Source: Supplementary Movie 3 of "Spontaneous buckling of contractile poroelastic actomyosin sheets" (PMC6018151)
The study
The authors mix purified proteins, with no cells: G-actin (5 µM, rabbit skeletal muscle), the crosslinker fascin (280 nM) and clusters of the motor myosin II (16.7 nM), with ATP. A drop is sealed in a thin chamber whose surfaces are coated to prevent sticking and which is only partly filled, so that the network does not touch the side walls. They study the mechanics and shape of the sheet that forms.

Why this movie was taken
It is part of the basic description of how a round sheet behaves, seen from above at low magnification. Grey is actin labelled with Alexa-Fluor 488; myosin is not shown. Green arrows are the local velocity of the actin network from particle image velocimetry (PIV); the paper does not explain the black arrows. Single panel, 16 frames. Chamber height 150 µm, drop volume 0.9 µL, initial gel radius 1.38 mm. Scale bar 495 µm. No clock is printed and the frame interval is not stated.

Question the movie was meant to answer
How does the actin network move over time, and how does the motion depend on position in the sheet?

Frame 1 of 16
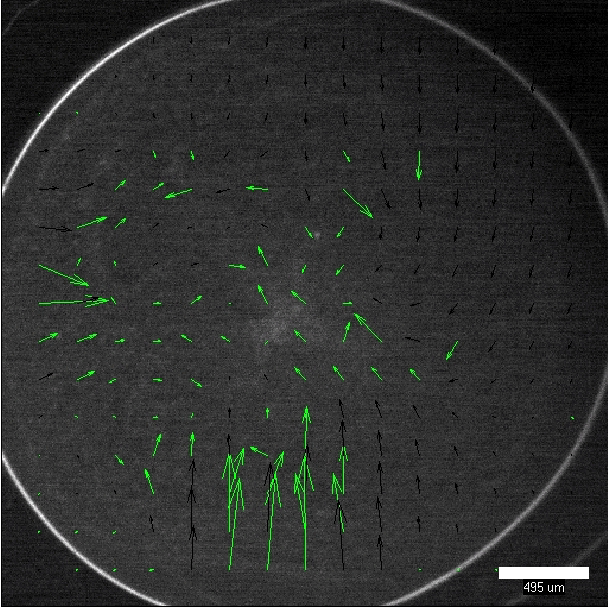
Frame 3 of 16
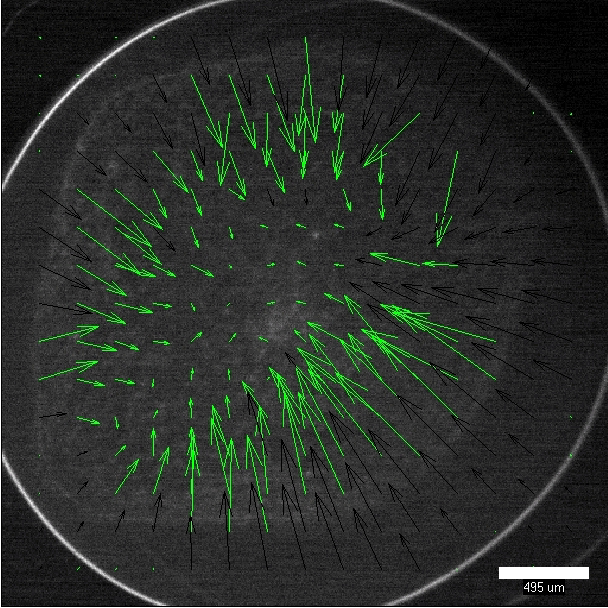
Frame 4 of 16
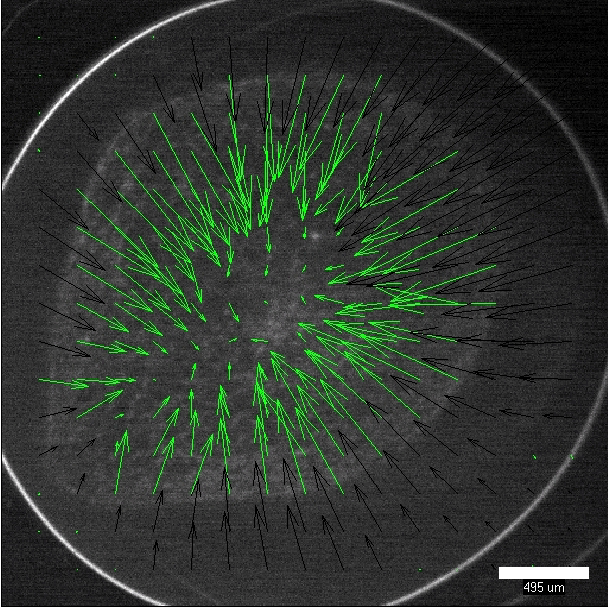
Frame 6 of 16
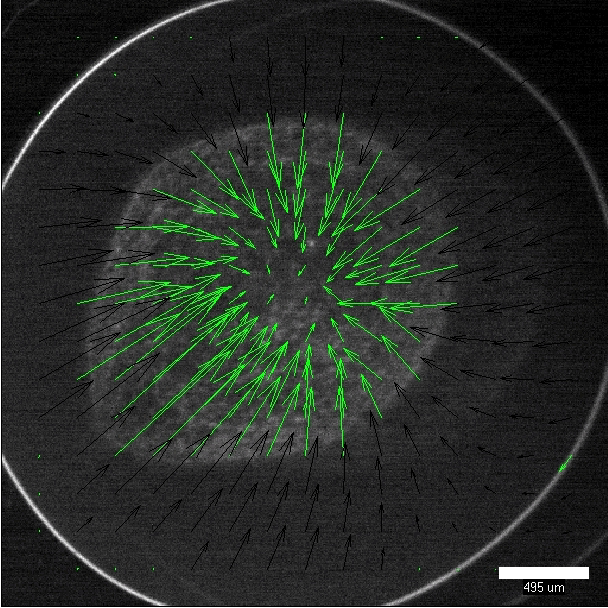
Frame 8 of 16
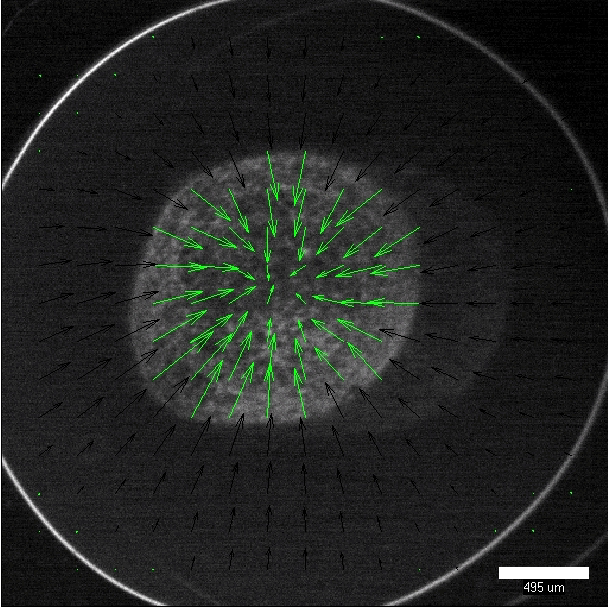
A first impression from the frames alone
Shrinkage spreads from rim to centre, then the order reverses slightly, so the actin density evens out. Seen: in frames 1-4 the outer zone moves while the speck hardly does. In frames 4-6 the speck starts to move, and by about frame 8 it keeps pace with the rim. The dense rim band is clear in frames 5-9 and gone by frames 13-16. Established: a network that must expel fluid can compact first at its free, draining boundary. Inference: the inner network must later shrink by a slightly larger fraction than the rim, which fits a drainage front reaching the centre. The disappearance of the band matters most, because it argues against a permanent excess of motor or crosslinker at the rim. A delayed build-up of myosin tension inside could look similar.

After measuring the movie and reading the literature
Gel shrinkage spreads from rim to centre
In this one round sheet of actin and myosin the edge shrinks first and the middle later shrinks proportionally faster, so the dense rim fades; the authors already plot this density catch-up for the same sheet and model it as fluid being squeezed out.

What cannot be tested comes first. Drainage would need drops of several sizes, a changed viscosity, tracked solvent and whole-drop myosin. This movie has none of these, so cause is inferred, mostly from the authors' own experiments.

What is seen is clear in this gel. After removing the arrows I tracked the bright speck, outlined the sheet and matched its texture between frames. The speck moves only about 12 µm over frames 1-4 and then travels steadily inward. The outer zone shrinks faster than the centre in 4 of 4 intervals over frames 4-8, and the centre faster than the outer zone in 8 of 8 over frames 8-16. The extremes are 9 against 24 log % per frame early and 20 against 12 late. Computer-shrunk frames 8, 11 and 13 gave flat profiles, so the late reversal is not made by the method. That control did not cover the arrow-crowded early frames, where tracking is weaker.

Brightness agrees. The rim is 1.37 times the mid zone at frames 6-7, level at frame 11 and 0.77 at frame 16, without saturation. The strains predict a 1.5-fold relative gain of the centre after frame 8; brightness gives 1.44 (calculated). So the band fades mainly by motion. The end state is not uniform: the rim dips below the mid zone, a dark centre remains and the lower half is bright.

The other movies give limited support. The full crossover was not measured in any of four. Movie 9 shows the late centre lead in 7 of 8 intervals, but its first is a tie, and its rim remains denser than its centre. Movie 7 shows no difference beyond two standard errors. Movie 10 strain was not measured. The argument that band loss rules out a permanent rim excess is therefore weak.

The best explanation is poroelastic contraction: motor stress is unbalanced only at the free edge, which compacts first, and deformation spreads inward as fluid leaves. Delayed tension inside is not excluded. The source supports drainage with outward-moving beads and viscosity scaling, though its model does not reproduce every curve.

The paper already contains the core. Supplementary Figure 5 plots periphery, bulk and centre density of this very gel converging, and Supplementary Figure 18 models the changing velocity profile. Only the measured strain timing is missing from what I read; Methods were not read. The nearest other paper opened, PMC4764591, shows edge build-up in microtubule networks. The finding is real, ordinary for this system and low in interest.

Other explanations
1) Delayed build-up of tension inside (about 15 %). Same strain order; untested here. The authors report that myosin clusters move with the gel (caption of Supp. Fig. 3) and model bound motors as uniform in space but rising in time (Supp. Fig. 17). Neither is a measurement of internal stress, so this is not excluded.
2) Rim slows because it stiffens or reaches its final density. Not exclusive; part of poroelastic relaxation. The paper says the rim saturates while bulk density rises in the Movie 9 gel.
3) Display scaling, bleaching or light spread as main cause of band fading (under 5 %). Background falls from 45 to 8 grey levels and total gel signal by about 26 % over frames 8-16, so such changes exist, but strain is independent of them and predicts the ratio change. They, or a thinner edge, may explain the rim ending below mid.
4) Tracking artefact: unlikely after frame 8 (correlation at least 0.83; null flat). Less well excluded for the early rim lead, which rests also on the speck hardly moving while the edge does.

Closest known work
PMC6018151 (source, opened): same gel, rim-first density, later interior catch-up, poroelastic model. Left as new: only the measured strain-rate crossover and its timing, which is nearly the time derivative of the density already plotted.
PMC4764591 (Foster et al., active contraction of microtubule networks; passages opened): density builds at the edge and velocity rises faster than linearly with distance, explained by active stress with a preferred density. Same rim lead; different filaments and motor; no late reversal in the passages read.
PMC5067607 (Boundaries steer the contraction of active gels; passages opened): boundary force imbalance drives shape change; no rim/centre strain timing in the passages read.
PMC5007339 (abstract only): not opened.

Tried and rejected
Speck tracking without arrow removal jumped to other spots. Point-by-point matching timed out and was replaced by dense matching. A strain script crashed on printing. Outlines of frames 1-3 and the 3->4 strain were discarded. Segmentation failed or took the wrong object in Movie 7 before frame 19, Movie 9 frames 13-15 and Movie 10 frames 12, 15, 24. Outlines used for Movie 7 strain jump between frames 13 and 16, another reason not to count it. In Movie 7 rim/mid falls only from 1.34 to 1.22 and the centre stays brighter around its hole. My first version said Movie 9 shows the same crossover; its earliest measured interval (17->18) is 26.1 centre, 26.6 outer, a tie with a mid-zone peak of 31, so only the late lead is claimed now. Display scaling as main cause of band fading was rejected.

